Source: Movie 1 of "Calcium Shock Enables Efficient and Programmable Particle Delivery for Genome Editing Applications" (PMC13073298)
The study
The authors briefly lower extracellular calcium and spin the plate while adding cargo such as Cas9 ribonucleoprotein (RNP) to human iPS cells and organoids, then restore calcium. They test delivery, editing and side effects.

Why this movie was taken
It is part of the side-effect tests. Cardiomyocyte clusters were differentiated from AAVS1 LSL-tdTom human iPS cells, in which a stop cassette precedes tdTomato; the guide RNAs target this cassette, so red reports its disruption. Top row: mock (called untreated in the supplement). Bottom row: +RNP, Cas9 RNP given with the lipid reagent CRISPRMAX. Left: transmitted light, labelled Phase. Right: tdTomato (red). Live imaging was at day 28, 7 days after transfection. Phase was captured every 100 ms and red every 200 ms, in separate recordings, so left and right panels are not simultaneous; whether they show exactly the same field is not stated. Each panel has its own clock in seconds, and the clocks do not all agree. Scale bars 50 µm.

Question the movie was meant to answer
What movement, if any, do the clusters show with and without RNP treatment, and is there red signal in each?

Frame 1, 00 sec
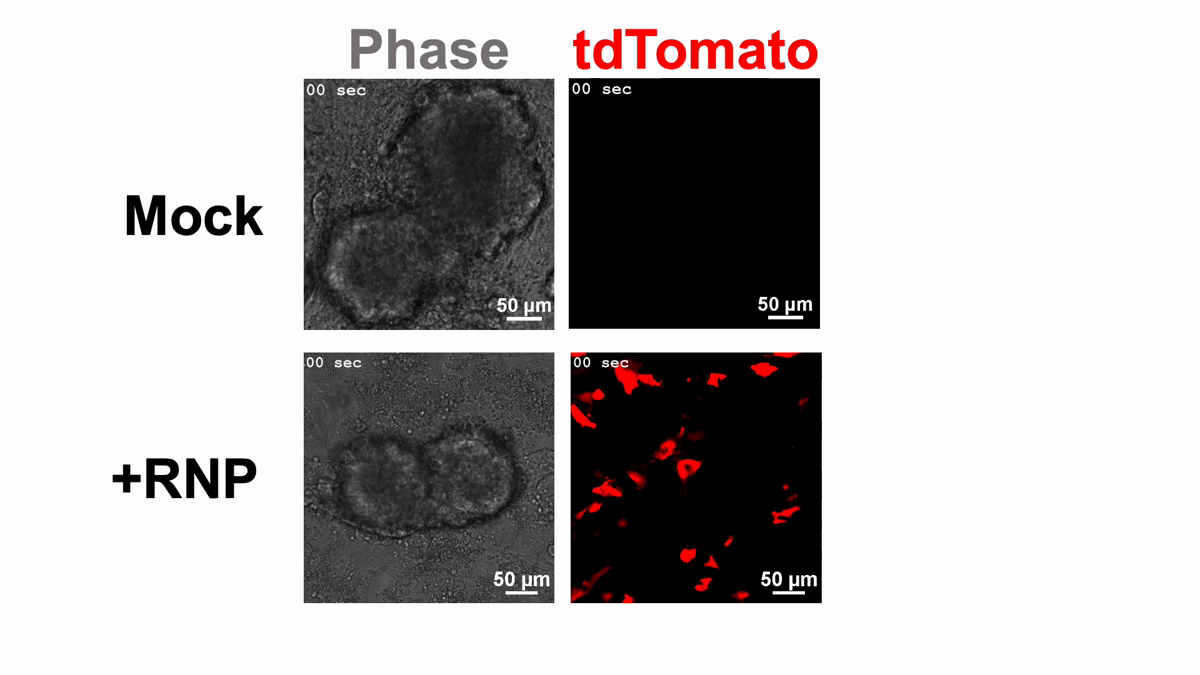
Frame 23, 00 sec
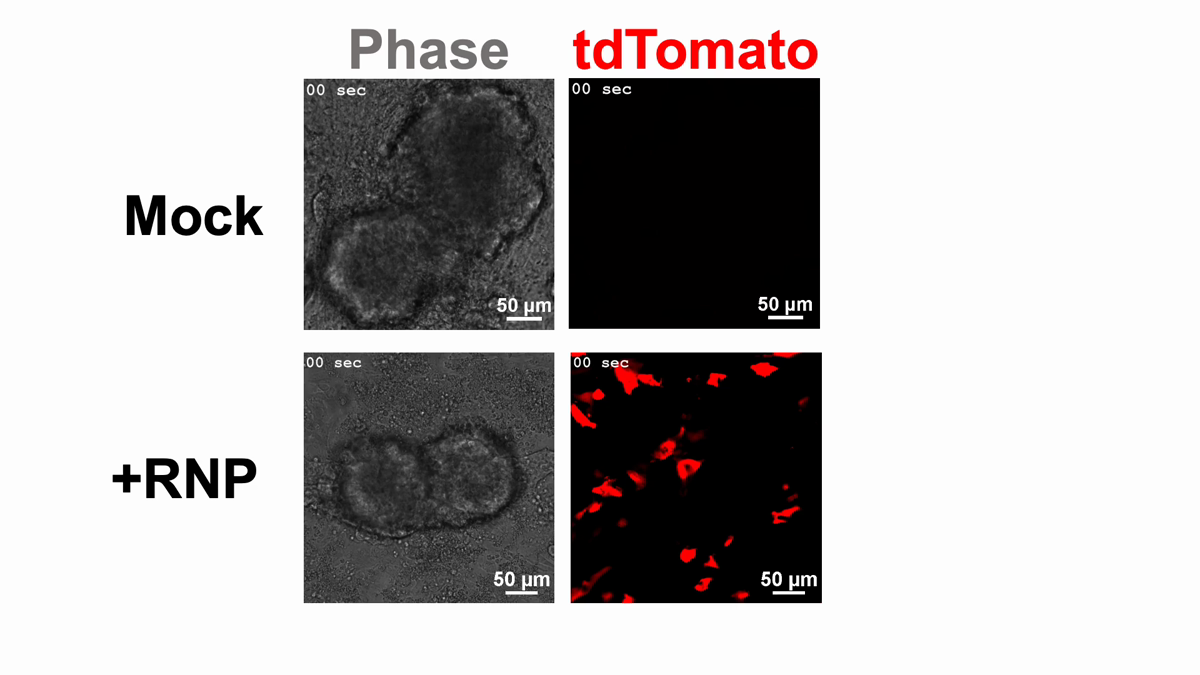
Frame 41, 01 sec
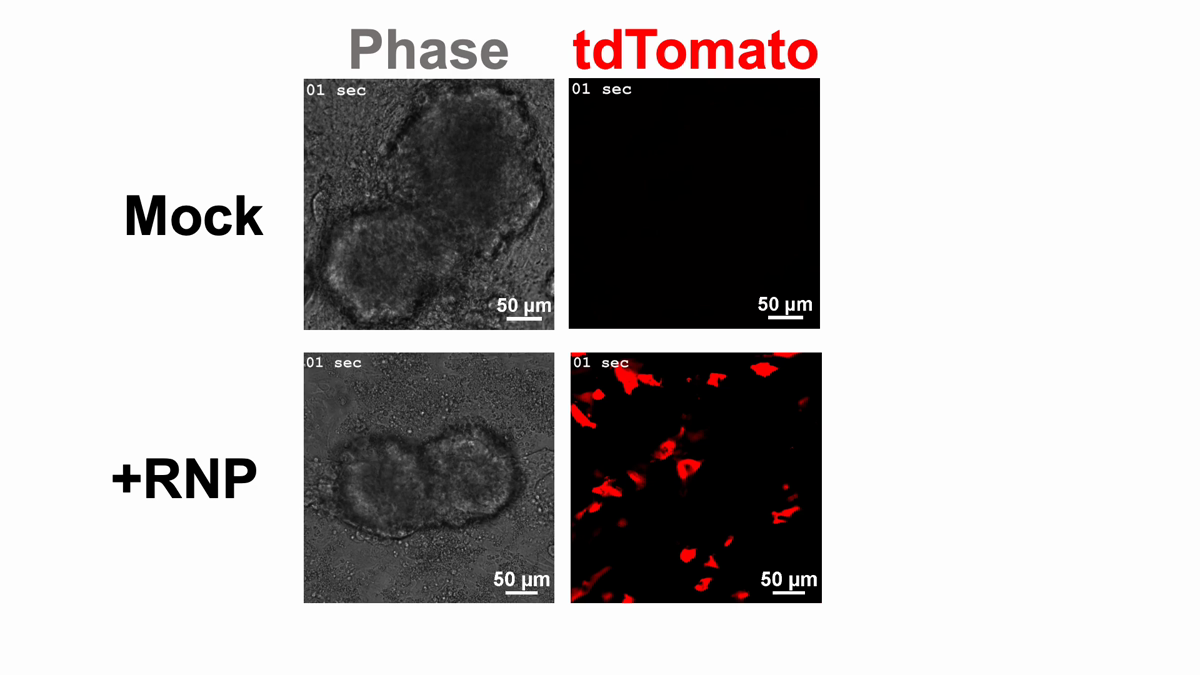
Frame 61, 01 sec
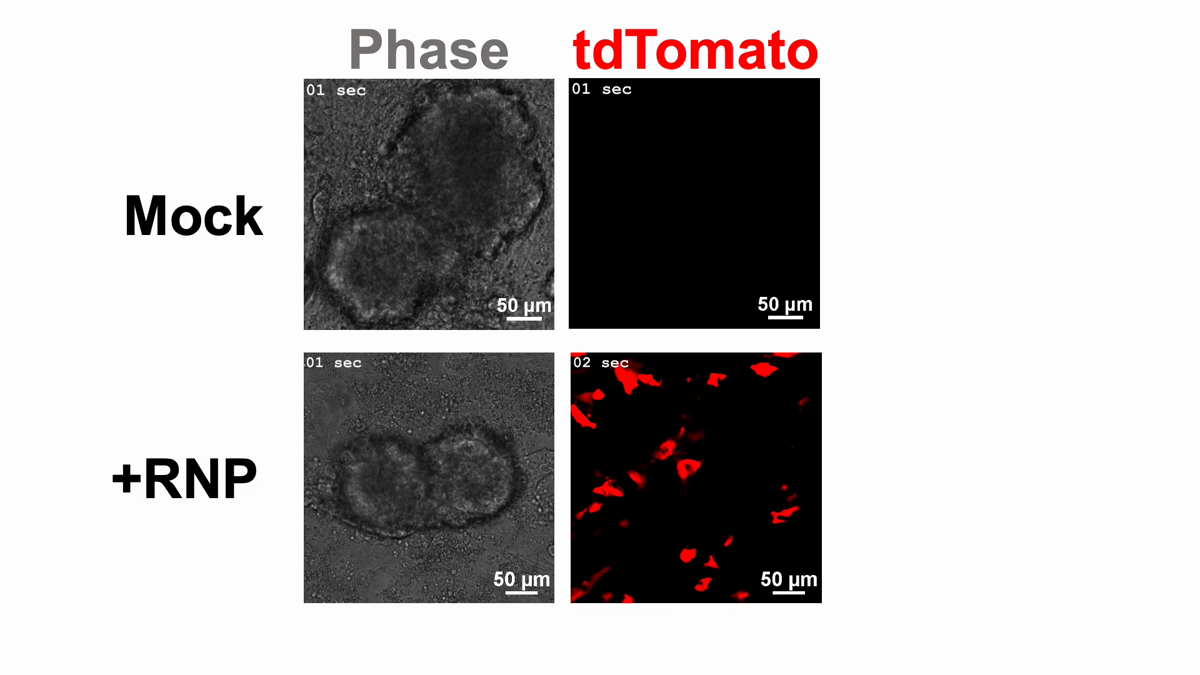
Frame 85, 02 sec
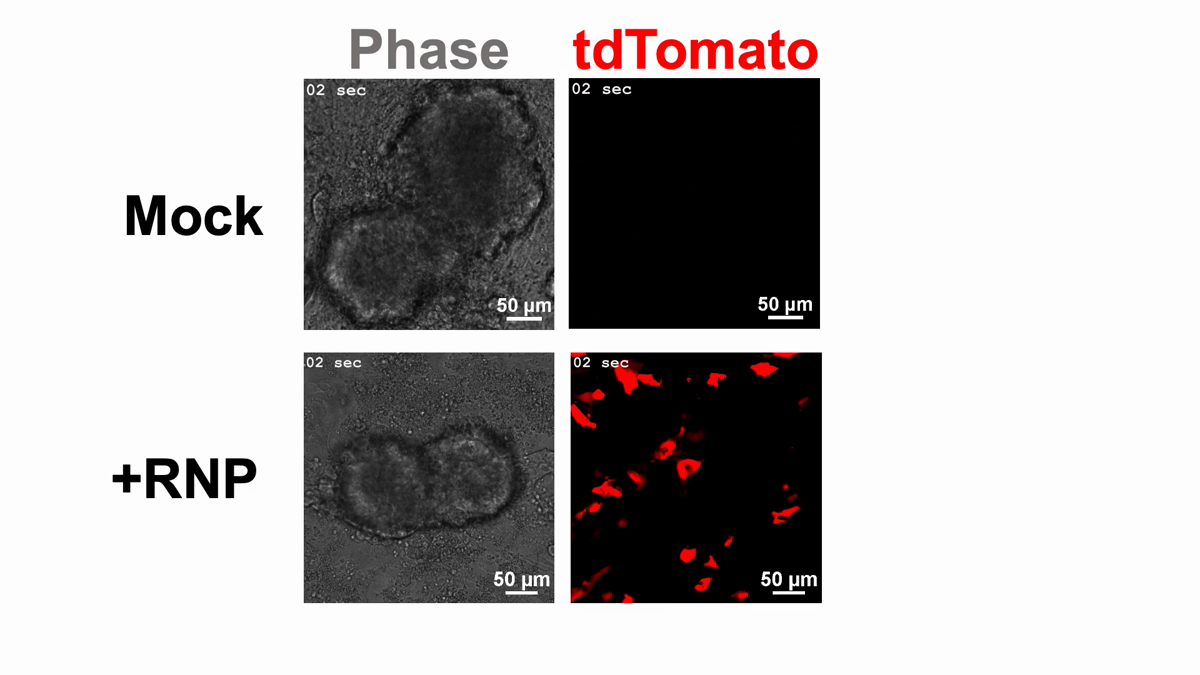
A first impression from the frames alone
Many edited cells lie where transmitted light shows no cluster, while the lobe interiors look sparse in tdTomato. Seen: bright, angular or elongated tdTomato cells sit well outside the paired cluster position, over areas that look like a flat granular dish in transmitted light. Others lie near the cluster's ends and neck, and large parts of the lobes show little signal. The distant cells do not move when the cells near the ends do. Inference, if the fields match as the shared movement suggests: RNP mainly reached flat, exposed, probably non-beating cells and the cluster surface, and less often the thick interior. A preserved beat would then be weak evidence about edited cardiomyocytes, because most of the beating muscle may be unedited. Alternatives: deep tissue hides fluorescence, focus is near the dish, the fields differ slightly, or edited interior cells express poorly.

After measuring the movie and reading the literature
Edited cells lie on and around heart clusters
In the one treated field shown, many gene-edited (red) cells sit in the cell layer around a beating heart-cell cluster, one half of the cluster has red cells and the other lobe has none, and the paper's own stained picture of the same spot already shows this.

Three tests that the reader's explanation needs cannot be run on this movie: depth, identity of the red cells, and genotype. What follows concerns one cluster in one field.

The first part of the observation is right. 22 of 26 red objects are centred outside the cluster outline. Both panels show the same field: where the cluster ends pull in, phase and red move alike, and most other sites are still in both (rho 0.88 over 16 sites, one site disagreeing). The supplement shows this cluster after fixation with the same pattern of red cells.

The second part is half right. The outside is also about three quarters of the area. Four red objects inside, against 6.8 expected, is no clear deficit (p=0.27), and red covers 7.8% of the cluster and 9.0% of the surroundings (p=0.47). Rim and core are equal. The count and the brightest pixels do lean outwards, and a deficit of nearly twofold could be missed. What is clear is a split: the left half is well marked (14%), the right lobe has no red at any threshold, live or fixed. Random placement empties a lobe 1.2% of the time, but the test was chosen after seeing the gap.

The apparently open dish is not empty. Nuclei lie across the field, and the muscle protein MLC2A reaches beyond the cluster, with several outside red cells looking orange against it (by eye). So "outside the cluster" does not mean "not muscle". Beating is strongest at the ends and lower edge and near zero at the neck. All 12 red objects more than 60 µm away are nearly still; some may be non-muscle or weakly coupled.

Red is saturated and its background is essentially zero, below mock, so weak deep signal may be lost. Another cluster in the paper has most edited cells over the tissue.

The best account, at about 55%, is patchy mosaic editing in a mixed culture. The paper gives about 11% of MLC2A+ cells, so a normal cluster beat mostly reports unedited muscle, and red cells that move may be passengers: a fair caution, inferred, needing no new biology. A surface bias remains possible, because CRISPRMAX with calcium shock edited largely the exterior stroma and surface of kidney organoids (PMC13336553). Confocal stacks of cardiac clusters, or sorted muscle and non-muscle cells, would decide.

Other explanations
1. RNP preferentially reached exposed flat cells and the cluster surface (reader's reading). About 30% as the main cause. For: empty right lobe; 22 of 26 objects outside, and saturated cover 1.9% inside against 3.8% far away, neither significant; CRISPRMAX editing in kidney organoids with calcium shock is largely in exterior stroma and at the surface. In this paper's kidney panels (Fig. S6A, C, G) many red cells also lie outside or at the edge of LTL+ tubules, by eye. Against: equal rim and core cover, left half 14% covered, Fig. S5E. Projection cannot separate surface from depth.
2. Optics or display hide deep red. It contributes with about 50% likelihood, not exclusive. For: near-zero background, saturated objects; MLC2A also faint over the clusters, strikingly in mock, though that could be stain penetration. Against: nuclei are visible over the cluster.
3. The panels show different fields. Under 3%.
4. Surrounding edited cells are all non-muscle. About 15%. For: 12 of 12 distant objects are nearly still. Against: MLC2A extends beyond the cluster and several outside red cells look orange in the merge, by eye, bleed-through not excluded.
5. Chance or clonal patches alone emptied the right lobe. About 35% for that feature: random shifts give 1.2% for independent placement of this pattern, but the lobe was picked after viewing and clonality was not modelled.

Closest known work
Nearest: PMC13336553 (passages read): kidney organoids, calcium shock, AAVS1 stop-cassette tdTomato reporter, CRISPRMAX compared with ultrasound; distances of red-cell centroids from the surface show CRISPRMAX editing limited largely to exterior stroma and organoid surface. Same: reporter strategy, reagent, depth question, with a real 3D measurement. Differs: kidney; my search of it for cardiac terms returned no passage. Left as new here: at most an unproven cardiac example, 1 empty lobe of 2. PMC13073298 (source; passages read, figures opened): same field in Fig. S6I; no spatial measurement found. PMC5962539 (passages read): siRNA lipid complexes can be kept out of spheroids, and it cites earlier work in which complexes reached only the outer 3-5 layers; different cargo and cells. PMC6779884 (title and abstract opening only): non-viral transfection of hiPSC-cardiomyocytes is challenging; plasmid.

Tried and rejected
Dense optical flow was too noisy (flow in still areas) and was replaced by block phase correlation with a rest control. A general red deficit in the cluster was not found by cover (p=0.47), object count (p=0.27 binomial, 0.07 random shift) or saturated cover (p=0.14), but these have low power. Rim enrichment was not found. Outline changes and field offsets of up to 12 px do not create a deficit in cover (6.8-9.2%); the object count does depend on the outline (4 to 7 of 26). The random-shift null wraps round the edges and is approximate. Red/green overlap in Fig. S6I could not be measured because figures are not available to the script.

